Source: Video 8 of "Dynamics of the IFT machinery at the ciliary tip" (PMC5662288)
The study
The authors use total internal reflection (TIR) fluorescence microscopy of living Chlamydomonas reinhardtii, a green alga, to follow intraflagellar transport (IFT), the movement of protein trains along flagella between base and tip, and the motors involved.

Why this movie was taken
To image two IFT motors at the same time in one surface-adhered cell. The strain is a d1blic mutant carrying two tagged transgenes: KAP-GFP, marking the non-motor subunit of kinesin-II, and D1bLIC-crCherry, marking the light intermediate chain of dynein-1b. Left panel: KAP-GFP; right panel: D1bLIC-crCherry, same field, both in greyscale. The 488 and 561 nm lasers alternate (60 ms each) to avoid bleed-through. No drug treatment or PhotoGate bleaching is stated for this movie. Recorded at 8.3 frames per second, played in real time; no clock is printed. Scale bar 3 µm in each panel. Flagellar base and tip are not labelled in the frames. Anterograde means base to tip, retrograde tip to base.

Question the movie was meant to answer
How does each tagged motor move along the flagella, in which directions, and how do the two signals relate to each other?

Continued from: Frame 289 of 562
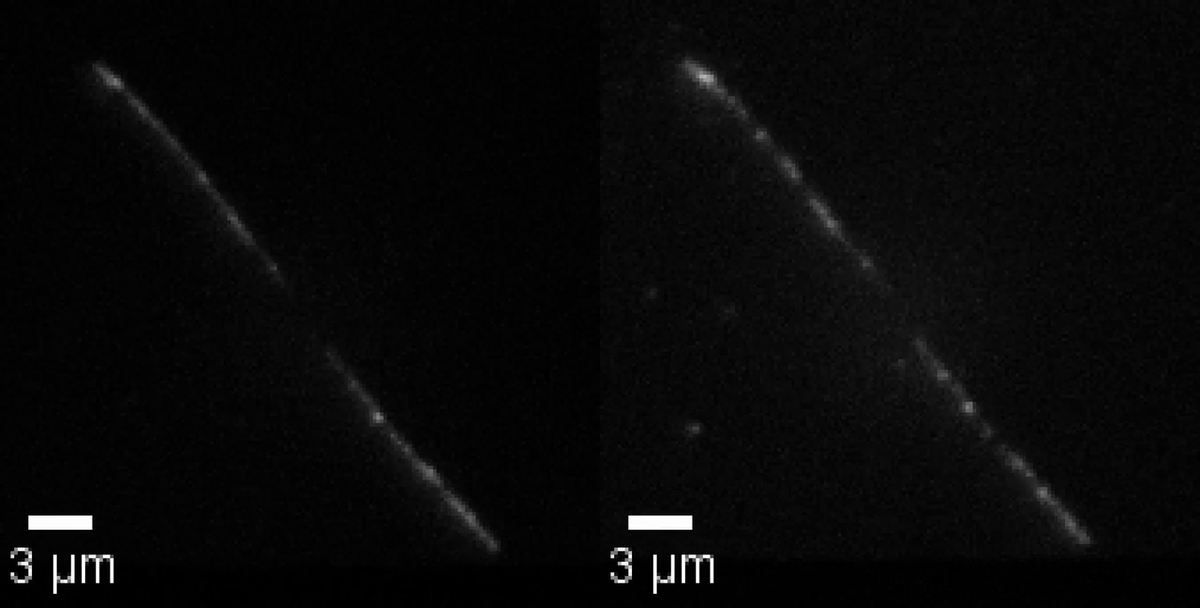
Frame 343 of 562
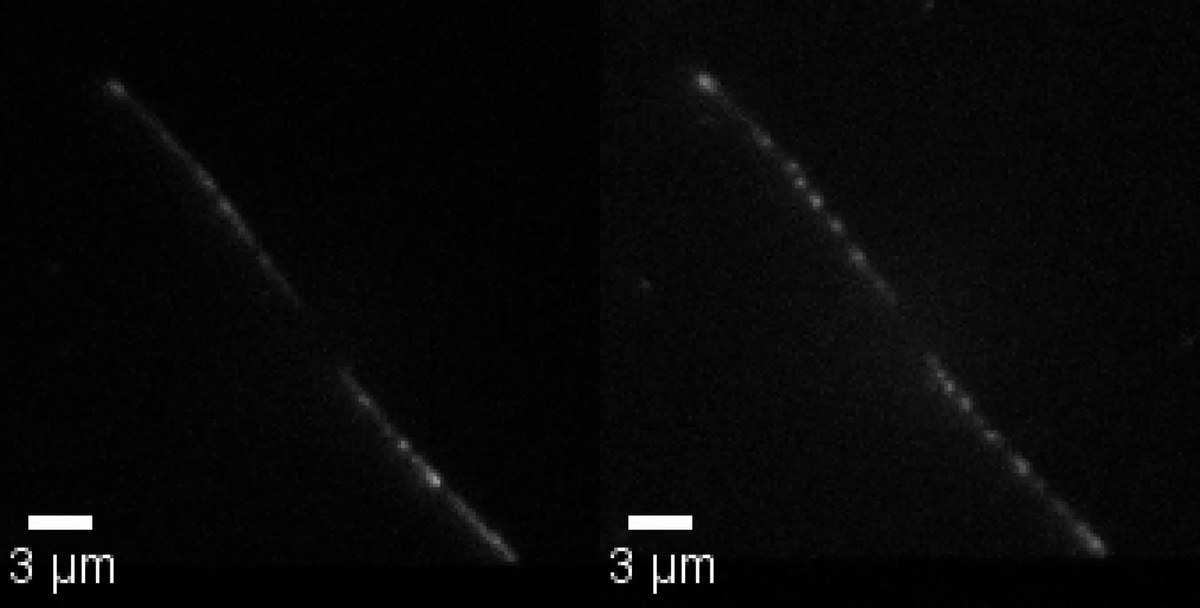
Kinesin-II and dynein-1b keep moving outward on shared trains while the cell still glides, lower flagellum leading, by about 0.9 µm in 1.7 s. In the lower flagellum, the paired train from my last note advances 3.9 µm over the glass, or about 3 µm along the axoneme (1.8 µm/s). A second D1bLIC punctum follows at a steady 2 µm, and its fainter KAP partner shows that it too carries kinesin-II. A shared train ahead merges into the tip region, and new puncta appear at the base.

In the trailing upper flagellum, the D1bLIC clusters separate into a row of puncta 1-2 µm apart that advance toward the tip; the middle ones carry KAP. Near the end, a D1bLIC punctum in the distal part, with no KAP partner, moves the opposite way, toward the base, by over half a micrometre. It is probably dynein-1b starting its return.

At the upper tip both motors brighten as trains arrive, then both fall by about a third from the starting level. The shared fading fits departure of both, lifting or bleaching, and gives no sign that kinesin-II leaves first.

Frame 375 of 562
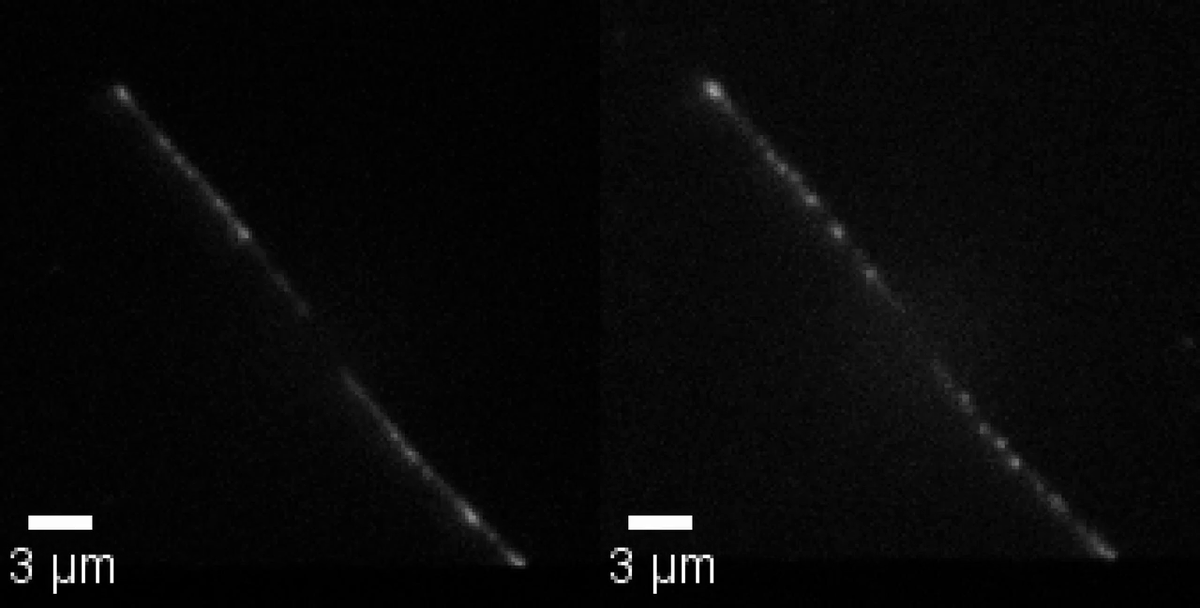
Dynein-1b is now clearly travelling back from the distal upper flagellum without kinesin-II. A bright D1bLIC punctum moves a little over 2 µm toward the base in 1.1 s, about 2.1 µm/s over the glass and 1.7 µm/s along the axoneme after the glide is removed, and KAP shows no matching track. It meets a file of outgoing D1bLIC trains, so their signals briefly add up to a bright distal cluster that then thins. Behind it, two D1bLIC trains advance about 1.5 µm tipward, roughly 2.5 µm apart; the leader ends with a sharp KAP partner.

In the lower flagellum, the leading shared train keeps a clear KAP spot and travels 2.3 µm over the glass, about 1.8 µm/s along the axoneme after 0.4 µm of glide is subtracted. The D1bLIC train behind it lags, so its former 2 µm spacing widens to about 2.7 µm while the next train closes to about 1 µm. Such unequal motion suggests a brief local hold.

Both motors recover together at the upper tip, by more than half, consistent with new arrivals or closer contact.

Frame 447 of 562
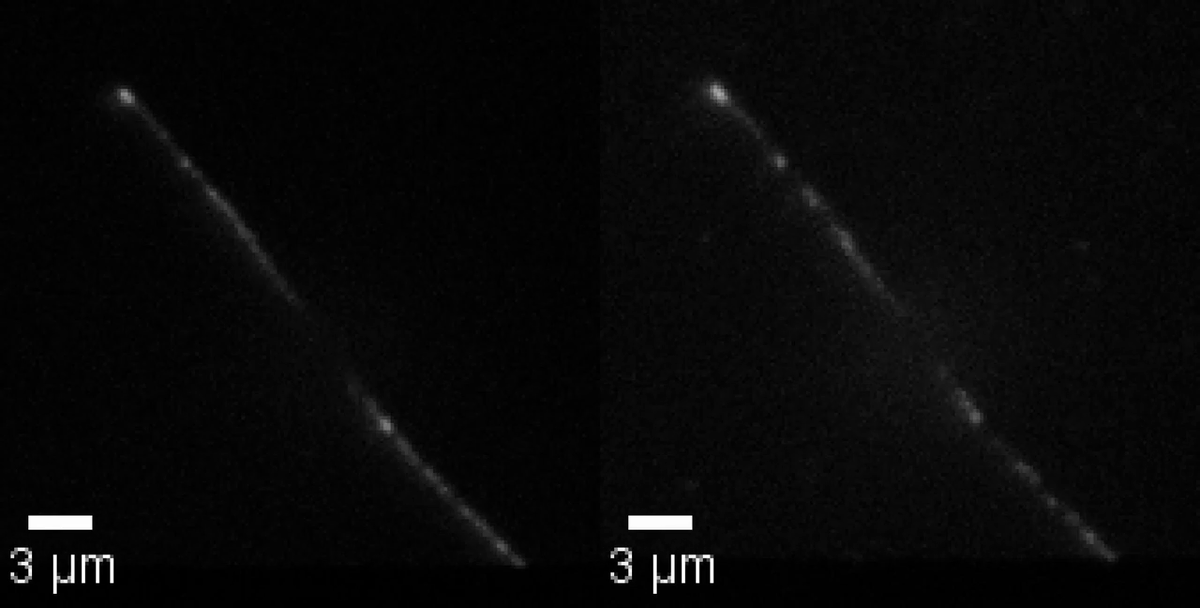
Outgoing trains speed up after a slow start, while dynein-1b returns through both flagella. In the upper flagellum, a KAP spot and its D1bLIC partner travel 4.3 µm tipward in 2.3 s, at about 1.5 µm/s at first and 2.2 µm/s later. A D1bLIC train behind it, and one newly loaded at the lower base with a bright KAP partner, also go from about 1.5 to 1.9-2.1 µm/s. The glide fades at the same time, so less membrane drag may help, or trains may simply run slower near the base.

In the lower flagellum, a D1bLIC streak without a KAP track moves about 1.7 µm baseward at roughly 1.6 µm/s, then stops. In the upper flagellum another moves baseward more slowly, about 1.2 µm/s, and this one has a faint KAP partner. Kinesin-II may occasionally ride back; in other work KAP return tracks are likewise faint and infrequent (PMC5451262).

The lower tip is now at or beyond the field edge, so signal there no longer reports turnaround. Both motors are bright at the upper tip, consistent with delivery.

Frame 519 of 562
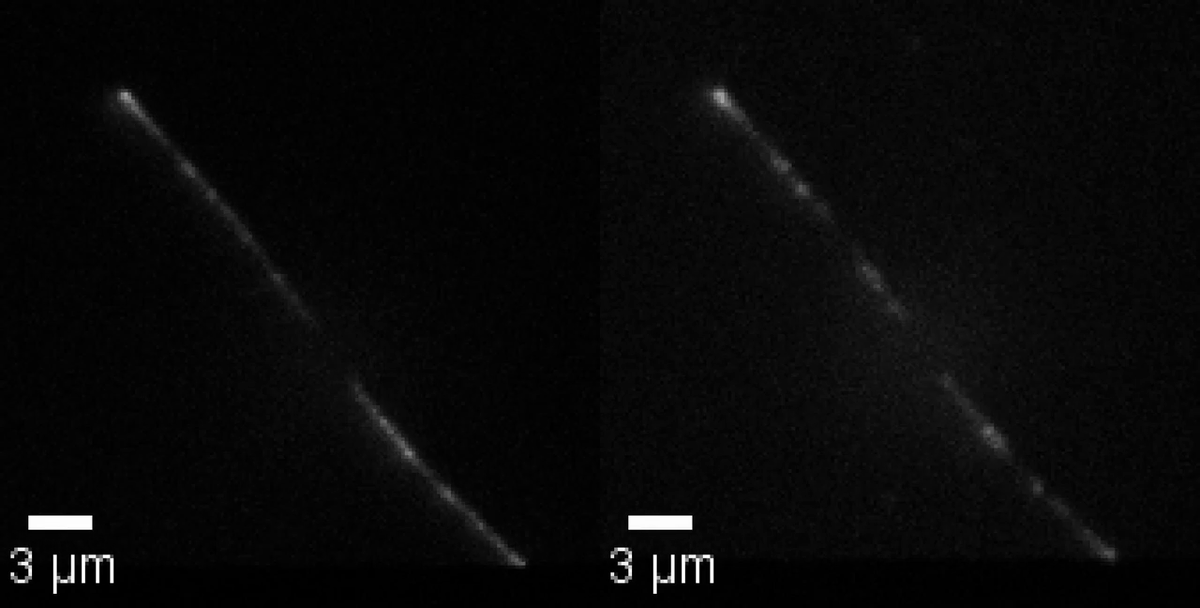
Shared anterograde trains travel steadily in both flagella at about 2 µm/s while the cell hardly glides. In the lower flagellum, the train loaded near the base in my last note carries KAP and D1bLIC about 4.5 µm tipward in 2.3 s. A second D1bLIC train leaves the base and follows about 3 µm behind at 1.8 µm/s; its KAP is less distinct. In the upper flagellum, a train with both motors advances about 4.6 µm, with a D1bLIC follower close behind. Equal speeds in both flagella favour freely running trains driven by the same motor.

The inward-moving upper spot from my last note, D1bLIC with faint KAP, continues toward the base and fades there after the first third of the interval. Near the end, another D1bLIC spot, with no clear KAP, separates from a bright outgoing train and starts back.

The lower leader dims in both channels, so cargo loss, bleaching or changing depth fits better than selective kinesin-II loss. New D1bLIC puncta enter near the upper base, and both motors stay concentrated at the upper tip.

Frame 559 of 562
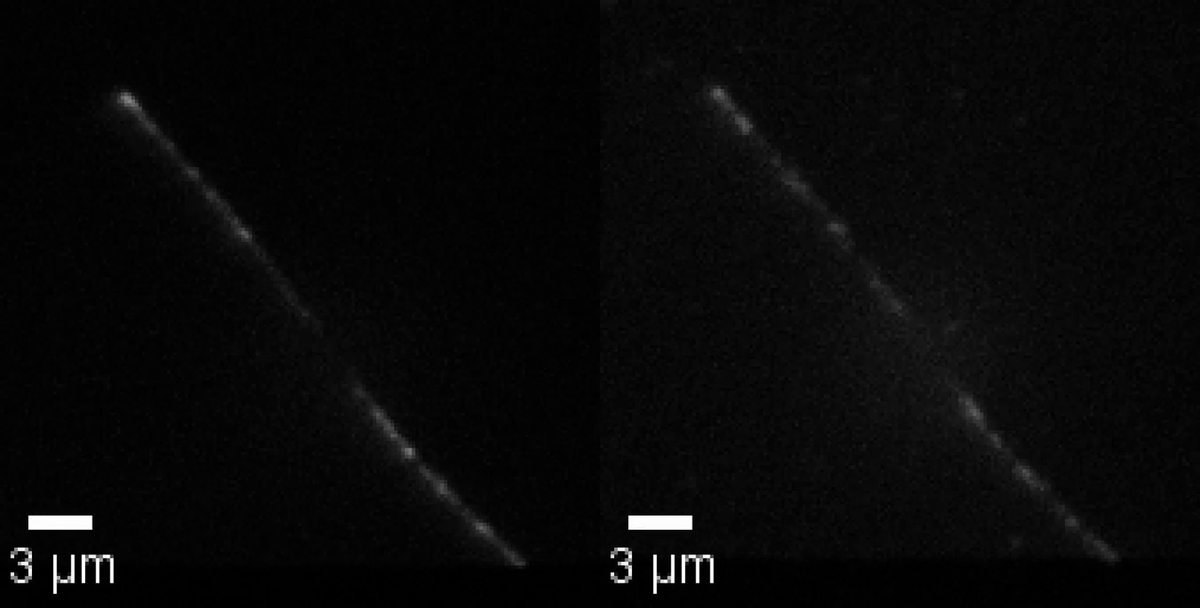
Shared trains of kinesin-II and dynein-1b are still moving tipward in both flagella, while the upper tip holds still, so this is transport rather than gliding. In the upper flagellum, a D1bLIC train from the proximal region travels about 2.8 µm in 1.3 s with a KAP partner that sharpens, and a leading D1bLIC train covers 2.7 µm. In the lower flagellum, two paired trains advance a little over 2 µm, with a third behind them from the base. A bright KAP spot there seems fixed, but it marks a stretch where successive trains brighten, probably because the flagellum lies closer to the glass.

Dynein-1b returns against this traffic: in the upper flagellum, a D1bLIC spot without a KAP track moves about 2 µm toward the base at roughly 2.3 µm/s.

Overall, the movie supports kinesin-II carrying dynein-1b outward on shared trains near 2 µm/s, with some dynein-1b returning mostly without KAP. Kinesin-II's diffusive return, known from other work, is not shown here; the even KAP haze between trains would fit it.

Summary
Intraflagellar transport stays active in both glass-adhered flagella throughout, for about 18 s; each recorded image is repeated three or four times in the file. KAP and D1bLIC puncta enter near the bases and run tipward on shared trains at about 1.8-2.1 µm/s, over a fainter, continuous KAP signal. Some trains hold for up to a second near the bases, then run at full speed. At about 5-6.5 s a shared train reaches the lower tip: KAP stays while D1bLIC falls and a D1bLIC punctum heads back. Other D1bLIC return tracks are clearest at about 10.5-12 s and near the end, in the upper flagellum. The cell glides with the upper flagellum leading (about 1.5-3 s), then with the lower leading (about 6-12 s, about 2.7 µm), while trains keep advancing. D1bLIC dims to about half by the end, probably in part by bleaching. The upper tip flickers in both channels early on as it bends and lifts.

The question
Both motors move base to tip together: along tracked outward D1bLIC stretches the median speed is 1.8 µm/s, and nearly half have clear KAP on the same path, with none on neighbouring paths. Return tracks are fewer and dimmer. D1bLIC moves tip to base at roughly 1-2.5 µm/s, sometimes stopping, usually without a KAP track; one slow return at about 13-15 s has faint KAP. Dynein-1b therefore goes both ways, while kinesin-II is seen on outgoing trains and as a haze. This fits work in which KAP mostly leaves trains at the tip (PMC5451262). The movie does not show KAP diffusing, and dim or fast return trains could be missed.

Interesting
1. At the lower tip the motors part: after a shared train arrives, KAP stays bright while D1bLIC drops by about 30% and one D1bLIC punctum returns at about 2.2 µm/s. This is one clear event, seen among other signals. Bleaching all but one two-colour train would test it.

2. Gliding reversed. In other work, returning trains that stop on the glass pull the cell toward themselves (PMC3679542). Some D1bLIC return tracks here end in a stop, but none is tied to a glide. The reversal is clear; the cause is a guess. Imaging FMG-1B with D1bLIC, or inhibiting dynein, would test it.

3. D1bLIC built up near the upper base with little KAP (about 5-6.5 s), drifting slightly baseward before trains left tipward. Waiting outgoing trains and returning dynein-1b may mix there. Confidence is low; an IFT-B marker in a third colour would show which.

